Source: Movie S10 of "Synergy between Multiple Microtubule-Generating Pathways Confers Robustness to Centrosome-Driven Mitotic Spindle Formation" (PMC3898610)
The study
The authors film mitosis in living Drosophila syncytial embryos, where many nuclei divide in a common cytoplasm, and interfere with different sources of microtubules to test how each contributes to the spindle.

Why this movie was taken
It tests injected interfering antibodies against DSpd-2 (a centrosome pericentriolar protein; low dose, 1 mg/ml) and Dgt6 (a subunit of Augmin, a complex involved in making new microtubules from existing ones). All embryos express EB1-GFP (white), which marks growing microtubule plus ends; DNA is not labelled. Panel A: anti-DSpd-2, no cold treatment stated. Panel B: cold treatment, anti-DSpd-2. Panel C: anti-Dgt6 plus anti-DSpd-2, after cold treatment. In the cold assay, metaphase embryos are kept on ice to depolymerise microtubules, then rewarmed; imaging typically starts about 30 s after removal. Frames are maximum projections of five slices. Printed clock, read as min:s, 00:00 to 08:46, about 2 s per distinct frame. No scale bar; panel widths about 49, 61 and 66 µm.

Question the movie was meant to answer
Under each condition, where do growing microtubules appear, and how do their signal and arrangement change over time?

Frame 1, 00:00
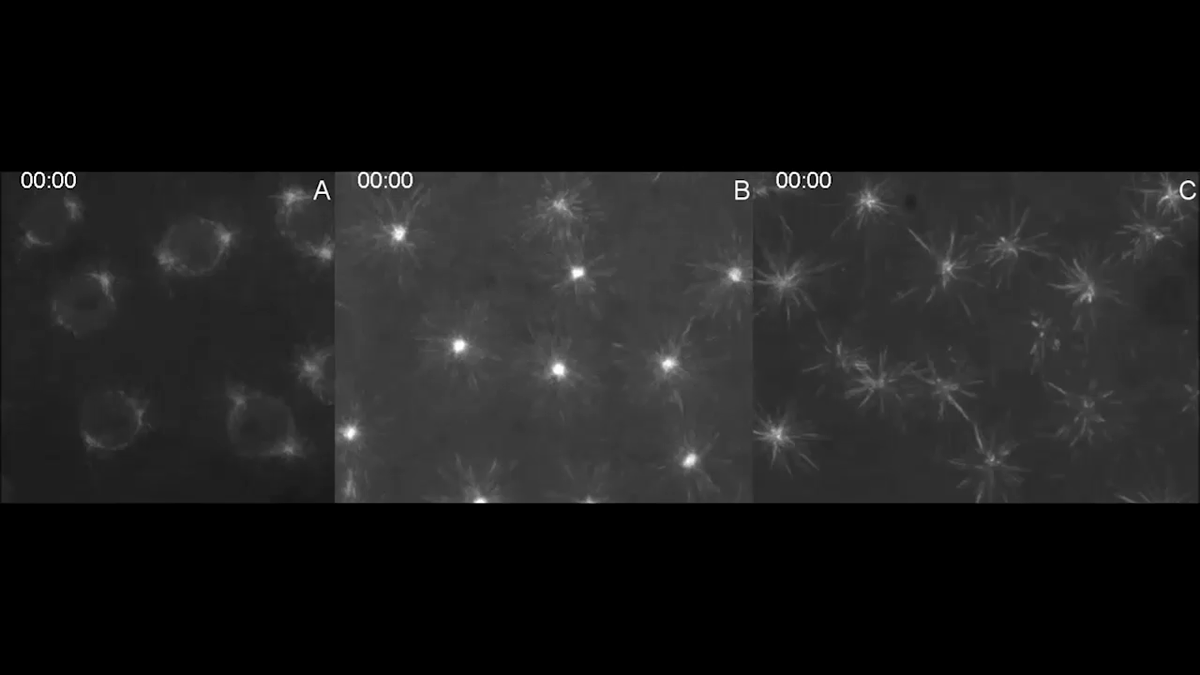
In a Drosophila syncytial embryo, nuclei divide almost synchronously in shared cytoplasm, each normally building a spindle between two centrosomes. DSpd-2 helps centrosomes assemble the pericentriolar material that nucleates microtubules. Augmin, through Dgt6, recruits γ-tubulin to existing microtubules so they branch, and chromatin supplies a further route. EB1-GFP reports only growing plus ends. The experiment weakens the centrosomal route, then uses cold to clear microtubules and ask where growth restarts, with or without Augmin.

In A, the nuclei appear to be in prophase, before the envelope opens: EB1 outlines rounded nuclei that still exclude most of it, with growth concentrated at paired centrosomes on roughly opposite sides. The low antibody dose has therefore not abolished centrosomal nucleation.

B and C should start from metaphase, and neither holds a recognisable bipolar spindle. In B, growth radiates from compact, EB1-rich foci with short, faint rays. In C, asters have weaker cores and longer, more distinct rays, and a few growing ends lie scattered between them, so regrowth is under way without Augmin at full strength. These foci may be centrosomes or chromatin-associated sites; without a DNA label, this frame cannot decide.

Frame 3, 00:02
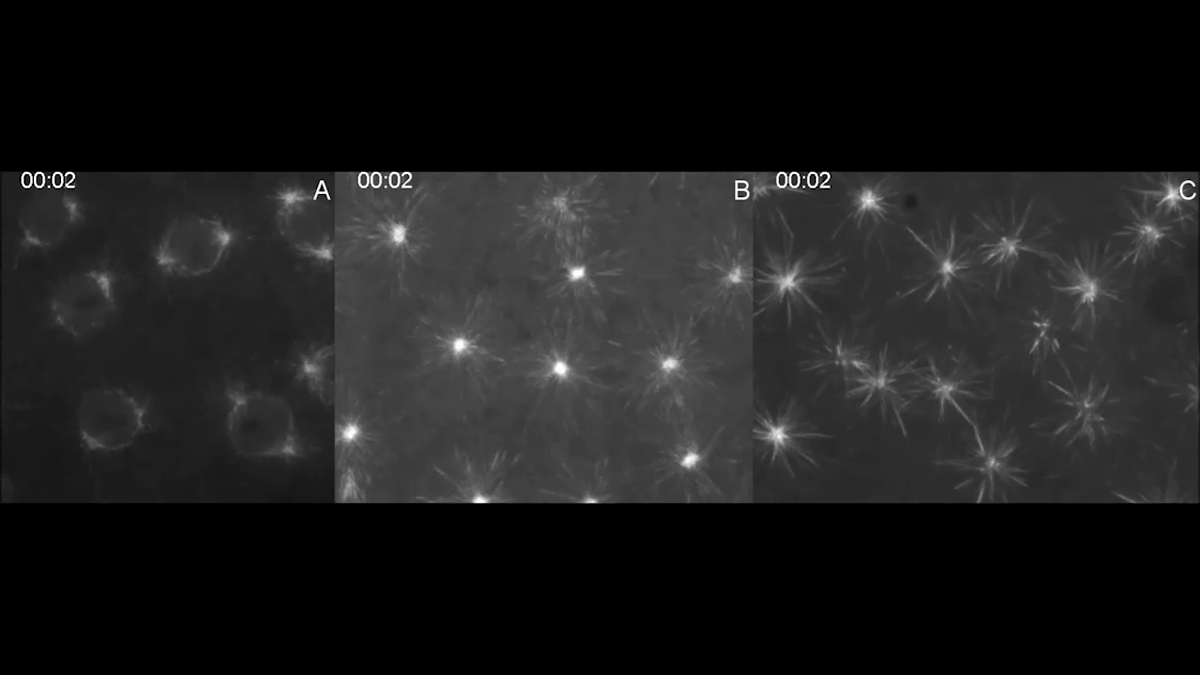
Microtubules keep growing out from the existing foci in both cold-treated embryos, and no clear new site of growth has appeared. In C, several asters now have denser EB1 cores and fuller rays, so plus ends are still leaving these centres with both DSpd-2 and Dgt6 targeted. Some ray tips that can be matched between frames moved outward by roughly a micrometre or less, a plausible distance for polymerisation in 2 s. Other long rays appear at full length, too fast for growth alone. They probably came into the imaged slices, and a focus shift could also account for part of the core brightening.

In B, rays around most foci are longer or more numerous, while some cores look less intense; the uppermost becomes diffuse. EB1 may be leaving the cores on elongating plus ends, but focus could contribute here too. The loosely organised cluster in C still lacks a strong core. A is unchanged, with its nuclear outlines intact.

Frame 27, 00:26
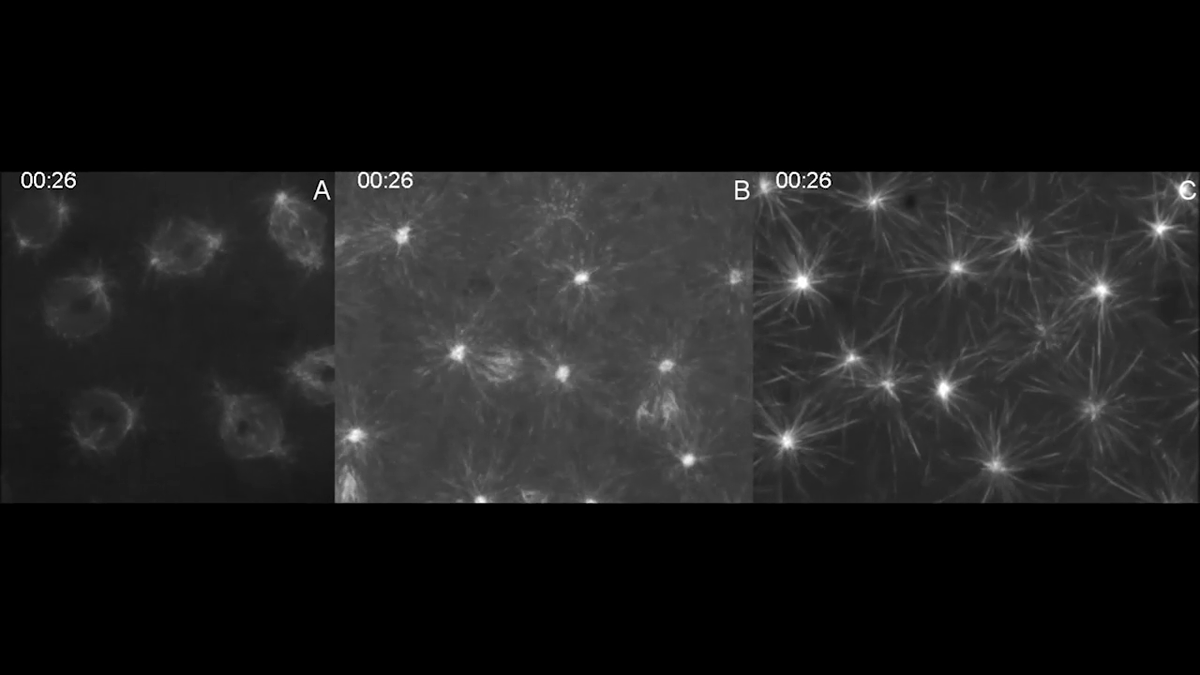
The DSpd-2-inhibited embryo in B is now growing microtubules in a second place, the region between paired foci. Wisps appear there by about 00:10 and thicken into fibrous patches by 00:26, in two pairs about 14-15 µm apart; most aster cores dim modestly, by up to about a third, while their rays keep their reach. This spacing suggests the foci are centrosomes, making the patches probably chromatin-associated growth amplified by Augmin; a companion film of cold regrowth with DNA labelled shows microtubules reappearing on chromosomes between such paired asters. One patch, at the field edge, was already forming at 00:02. Some tubulin or EB1 may be shifting from the cores to these sites.

With Dgt6 also targeted, C forms no comparable patch. Its asters instead send out longer rays, and many growing ends now lie far from any core, probably the tips of long astral microtubules. That fits a need for Augmin in the local amplification seen in B, though the two embryos may differ in timing.

In A, EB1 now fills several nuclei and fibres cross one, suggesting that the envelopes are becoming permeable and spindle assembly is beginning.

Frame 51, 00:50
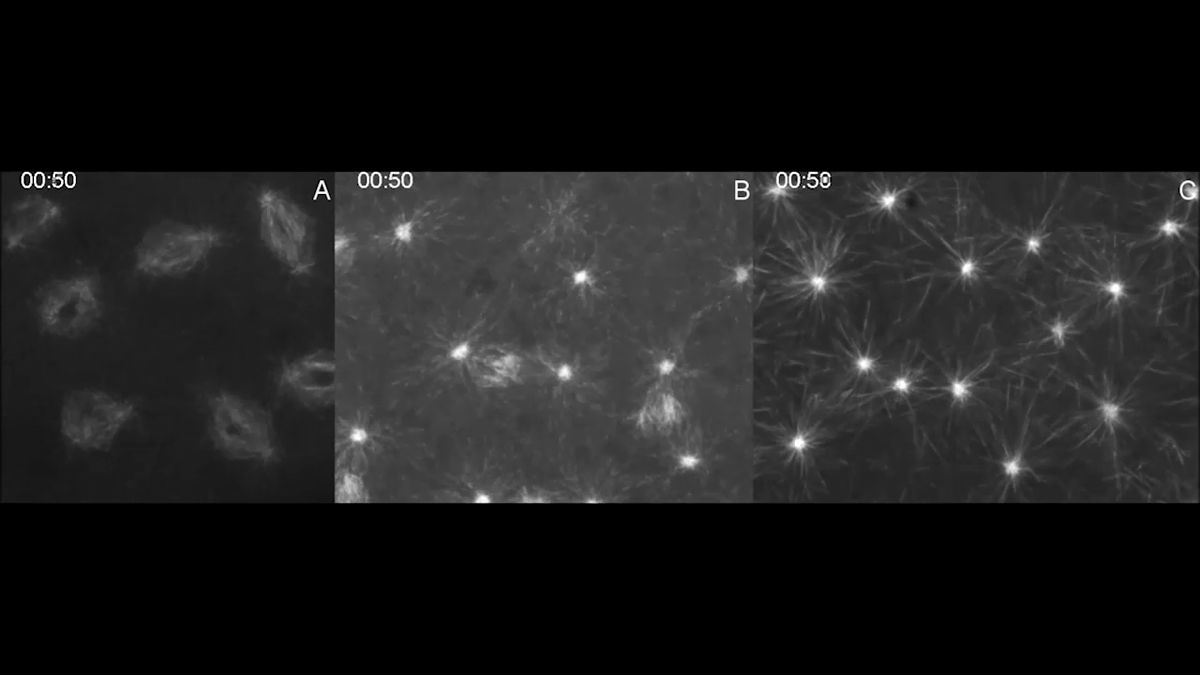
The DSpd-2-inhibited embryo in B is consolidating its second population of microtubules. In the two clearest pairs, the patches fill in gradually and their fibres draw closer together, some converging on the nearer focus. Motors and crosslinkers probably bundle the new microtubules and join them to centrosomal ones. Each patch still lies nearer one focus, so no symmetrical bipolar spindle has formed.

With Dgt6 also targeted, C remains dominated by asters. The loosely organised cluster gains a compact core around 00:42, and two central asters also sharpen, suggesting continued centrosome recovery, though a focus shift could contribute. Growing ends cross between asters, but any weak chromatin-driven growth would be hard to separate from overlapping rays, and nothing as dense as B's patches appears.

In A, EB1-rich fibres now span several nuclear regions, some spindle-shaped, while the polar foci weaken. Spindle assembly is thus proceeding with little focused growth at the poles; at least two regions still have a dark centre, possibly chromosomes.

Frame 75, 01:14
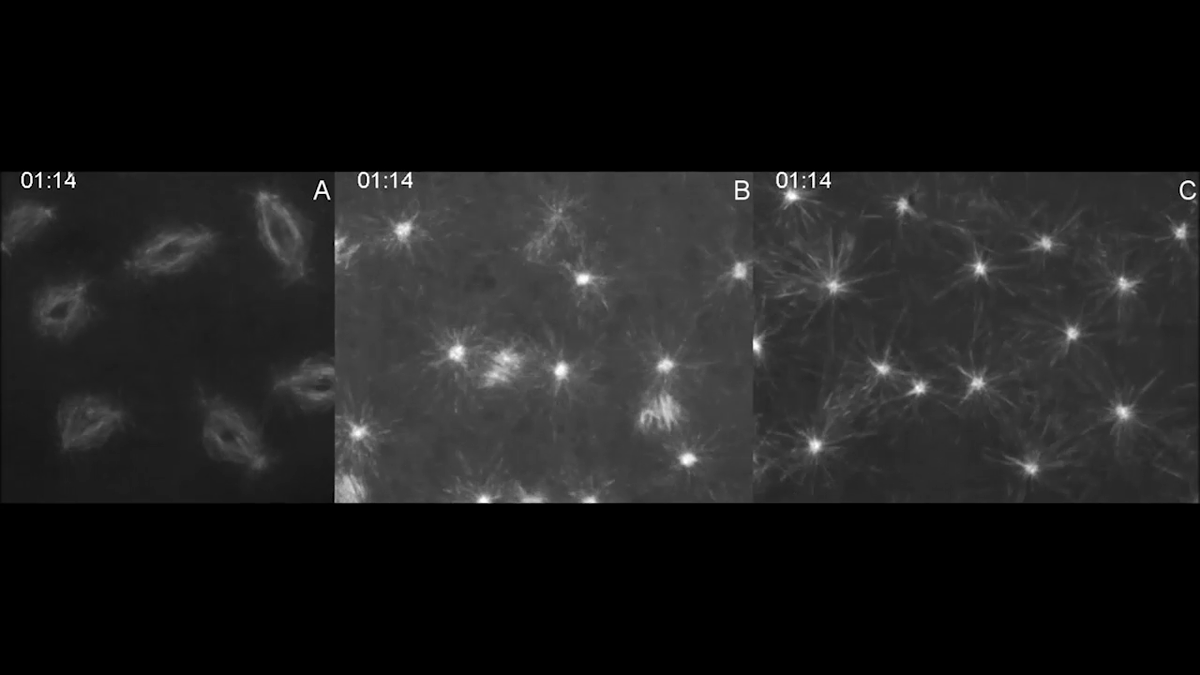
The DSpd-2-inhibited embryo in B is organising its between-foci microtubules into bundles. The patch in the right-hand pair resolves into several roughly parallel fibres by 01:14, perhaps forming kinetochore fibres, while the patch in the central pair becomes denser and more compact. Wisps also gather beside the diffuse uppermost aster, on the side facing its neighbour, so a third site is probably starting late. Both foci of each clear pair persist, but the patches still do not bridge them evenly.

In C, the cores fade and return between about 01:02 and 01:14, most likely because of focus, so this is not loss of nucleation. A faint mesh of short growing ends persists between the left central aster and its lower neighbour. It could be weak chromatin-driven growth or overlapping astral tips, and remains far sparser than B's patches.

In A, fibres increasingly run along the flanks of several spindle-shaped regions and converge at their ends, leaving dark centres probably occupied by chromosomes, consistent with prometaphase.

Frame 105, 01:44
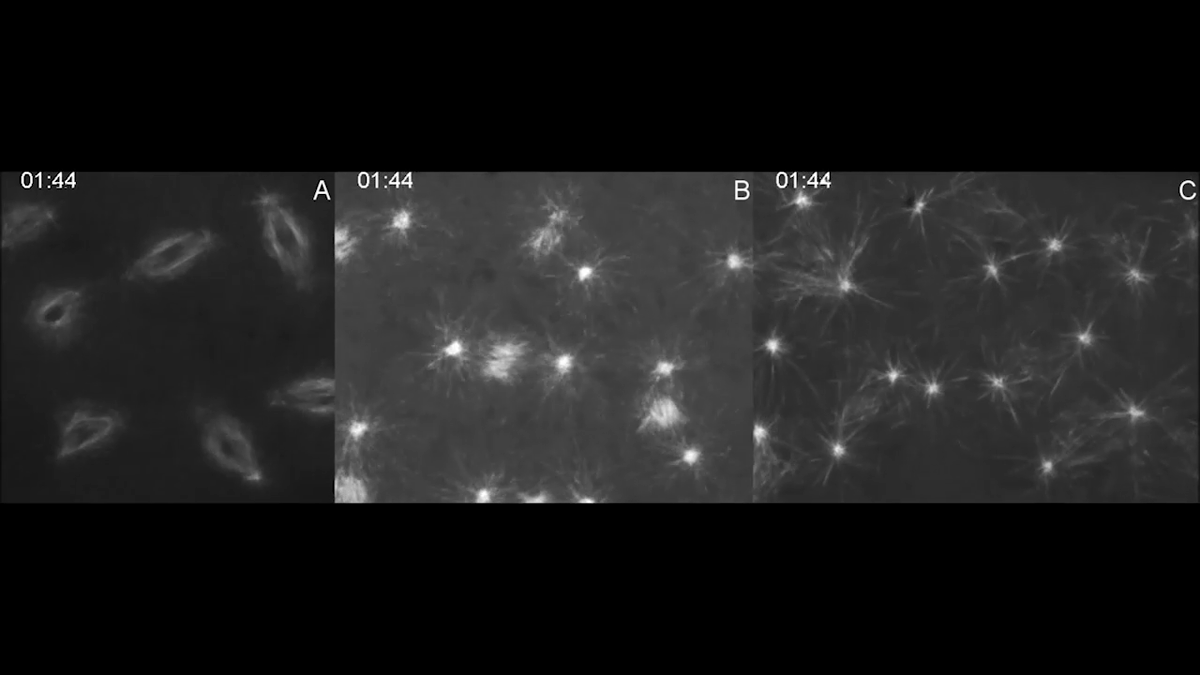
With both DSpd-2 and Dgt6 targeted, the asters in C are starting to interact in pairs. Between the left central aster and its lower neighbour, growing ends change from a scattered mesh to curved fibres that arch between the two cores by about 01:38, around a sparser middle. The upper-left and lower-right asters also send denser fans toward one neighbour. Paired cores lie roughly 14-15 µm apart, as in B, suggesting partner centrosomes. Chromosomes between them probably capture and stabilise astral microtubules, although weak chromatin-driven growth could contribute. This makes the mesh less likely to be chance overlap of tips.

In B, the patches remain far denser than anything in C. The central patch still sits just short of midway between its foci, where it formed, so it has not been re-centred; instead its fibres have become denser and lie more nearly along the pole-to-pole axis, probably through crosslinking and sliding by motors. The late third site has thickened into a compact patch.

A's spindles keep fibre-lined flanks and dark centres; no anaphase is visible.

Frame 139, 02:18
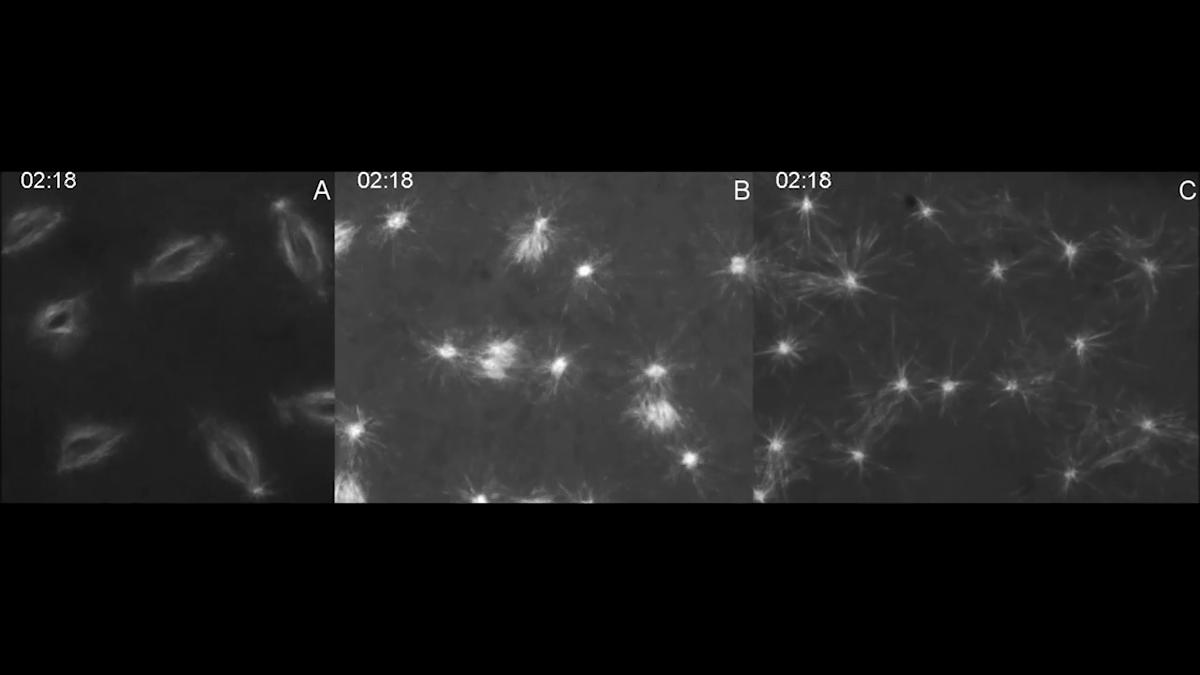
The DSpd-2-inhibited embryo in B is now joining its between-foci microtubules to the poles. Beside the uppermost aster, a compact core sharpens by about 02:00 and the late patch becomes a dense fan converging on it, resembling a half-spindle. In the central pair, fibres span the gap between the left aster and the brighter patch, while the rays on that aster's outward side come and go without a settled loss. Motors and crosslinkers are probably pulling bundle ends onto centrosomes, though the far sides remain poorly bridged; the poles of this pair are not drawn in, and lie about 16-17 µm apart.

With Dgt6 also targeted, linked asters in C draw together gradually: the left central pair and the lower-right pair each close by roughly 1-2 µm, while neighbouring unlinked cores keep their spacing. The arched fibres between them therefore probably bear inward force, through chromosome attachments or minus-end-directed motors, which supports real spindle assembly from astral microtubules. These fibres are still far sparser than B's patches.

A's spindles are steady, with no anaphase.

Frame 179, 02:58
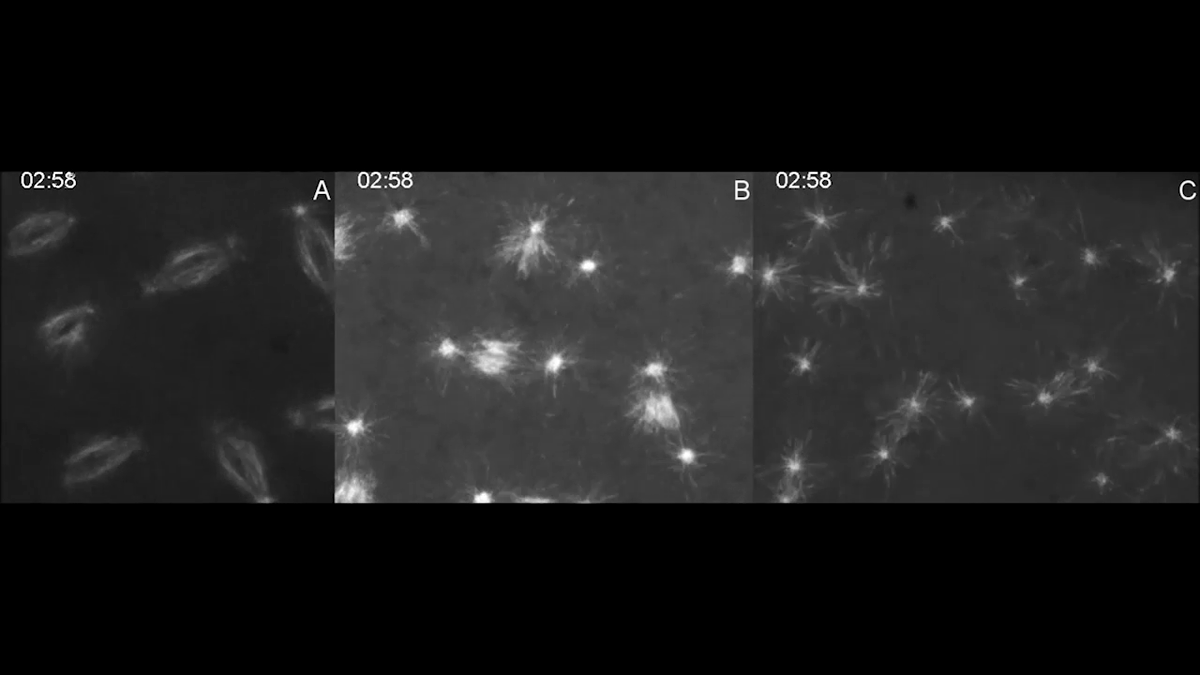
With DSpd-2 and Dgt6 both targeted, linked asters in C are drawing together further, so their connections must bear inward force. The left central pair closes steadily from about 12 to 8.5 µm. Its neighbour to the right, newly joined by a fan of growing ends, shortens by a similar amount. Cores from different pairs move apart instead, which rules out simple field drift, though tilting in depth could shorten the projected distances somewhat. Minus-end-directed motors such as Ncd, or pulling through shared chromosomes, probably outweigh the outward push, because few antiparallel microtubules lie between the poles. The cores' late dimming is widespread and may reflect focus.

In B, the central pair shortens by only about 1 µm. Its dense patch probably props the poles apart, and its parallel fibres now reach the left focus more clearly. The uppermost half-spindle's fan persists, still without bridging to its partner. A's spindles remain bipolar, with no anaphase.

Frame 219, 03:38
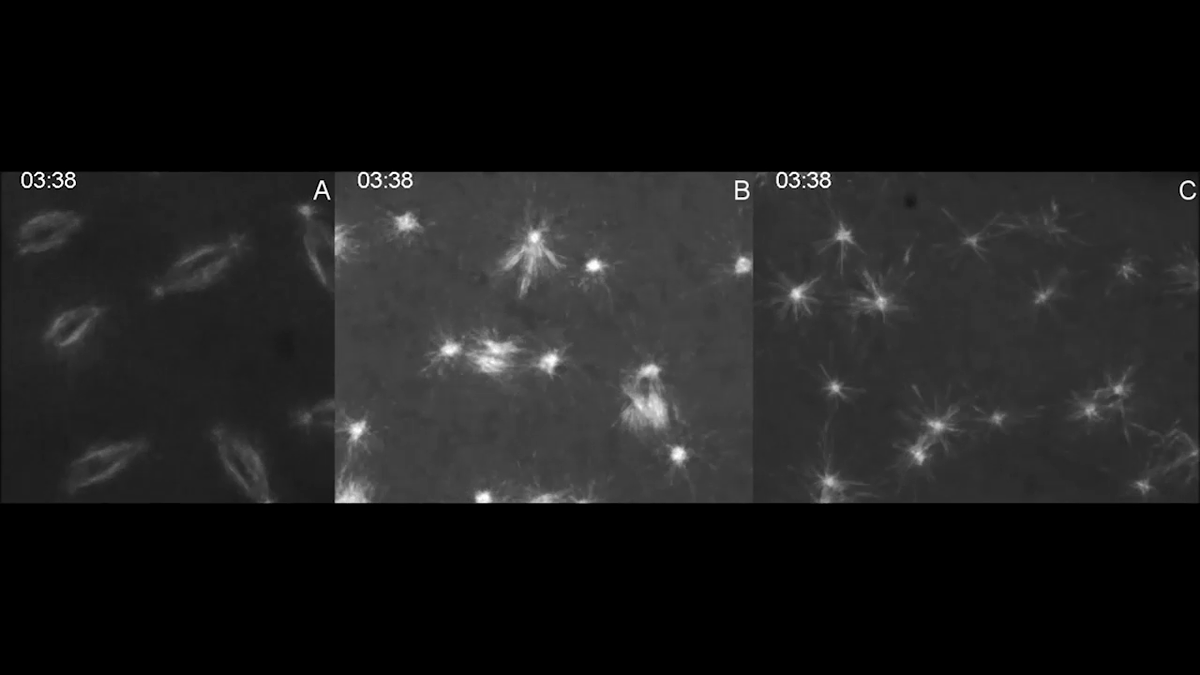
With DSpd-2 and Dgt6 both targeted, C's linked asters are collapsing toward each other. The left central pair and the central-right pair each shorten steadily from about 8.5 to 5.3 µm, and the arched fibres between them condense into short, narrow links. The lower-right pair, less advanced, closes from about 12 to 9 µm, and the upper-left pair, joined by long fibres at about 03:18, by only about 1 µm. Cores from different pairs again separate while the whole field drifts, so the pull lies within each linked pair. Without Augmin-dependent microtubules, the link probably resists inward motors poorly. Transient dimming near the end is focus, since cores and link return.

In B, the patches resolve into discrete bundles. The central one splits into parallel strands reaching toward both foci, now resembling a spindle, and this pair shortens by only about 1 µm. The uppermost fan separates into splayed prongs from one pole, like kinetochore fibres still without a partner.

In A, the smallest spindle becomes more evenly bipolar; no anaphase is visible.

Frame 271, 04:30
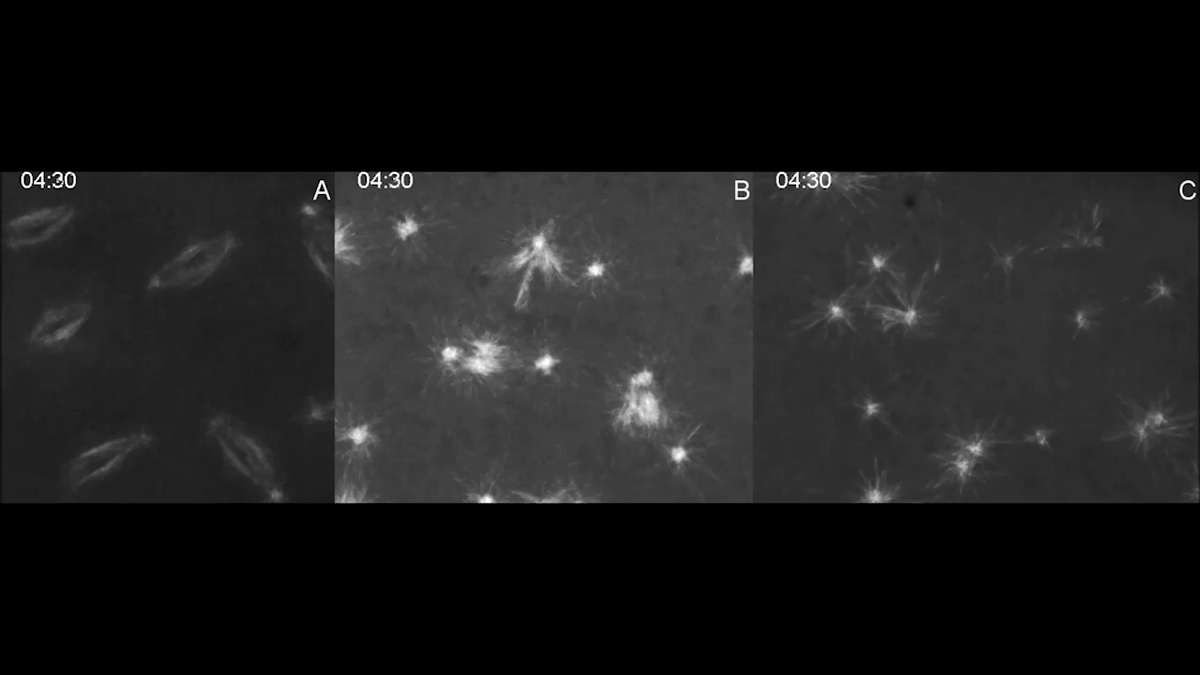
With DSpd-2 and Dgt6 both targeted, C's linked poles are nearly collapsing into shared asters. The left central pair shortens from about 5 to 3 µm, and the central-right pair, now carried to the lower right of the field, closes just as far, so that its rays form one starburst and almost no spindle is left between the poles to resist inward force. The upper-left pair also closes by about 1.5 µm. Its right-hand aster holds thick, splayed fibres on the side facing its partner, perhaps astral microtubules stabilised by chromosomes. The solitary aster nearby joins no pair, again tying closure to linkage.

In B, the central pair loses its near-spindle shape: by about 04:20 its patch becomes rounder and shifts about 1 µm toward the left focus as strands toward the right one thin out. Attachment to that pole was probably unstable. The poles still close by only about 1 µm, to 14 µm, so B's pair is being drawn in far more slowly than C's. One prong of the uppermost fan lengthens to about 10 µm, still continuous with its pole and without bridging to its partner.

A's spindles stay bipolar but their bodies are dimming, with no anaphase.

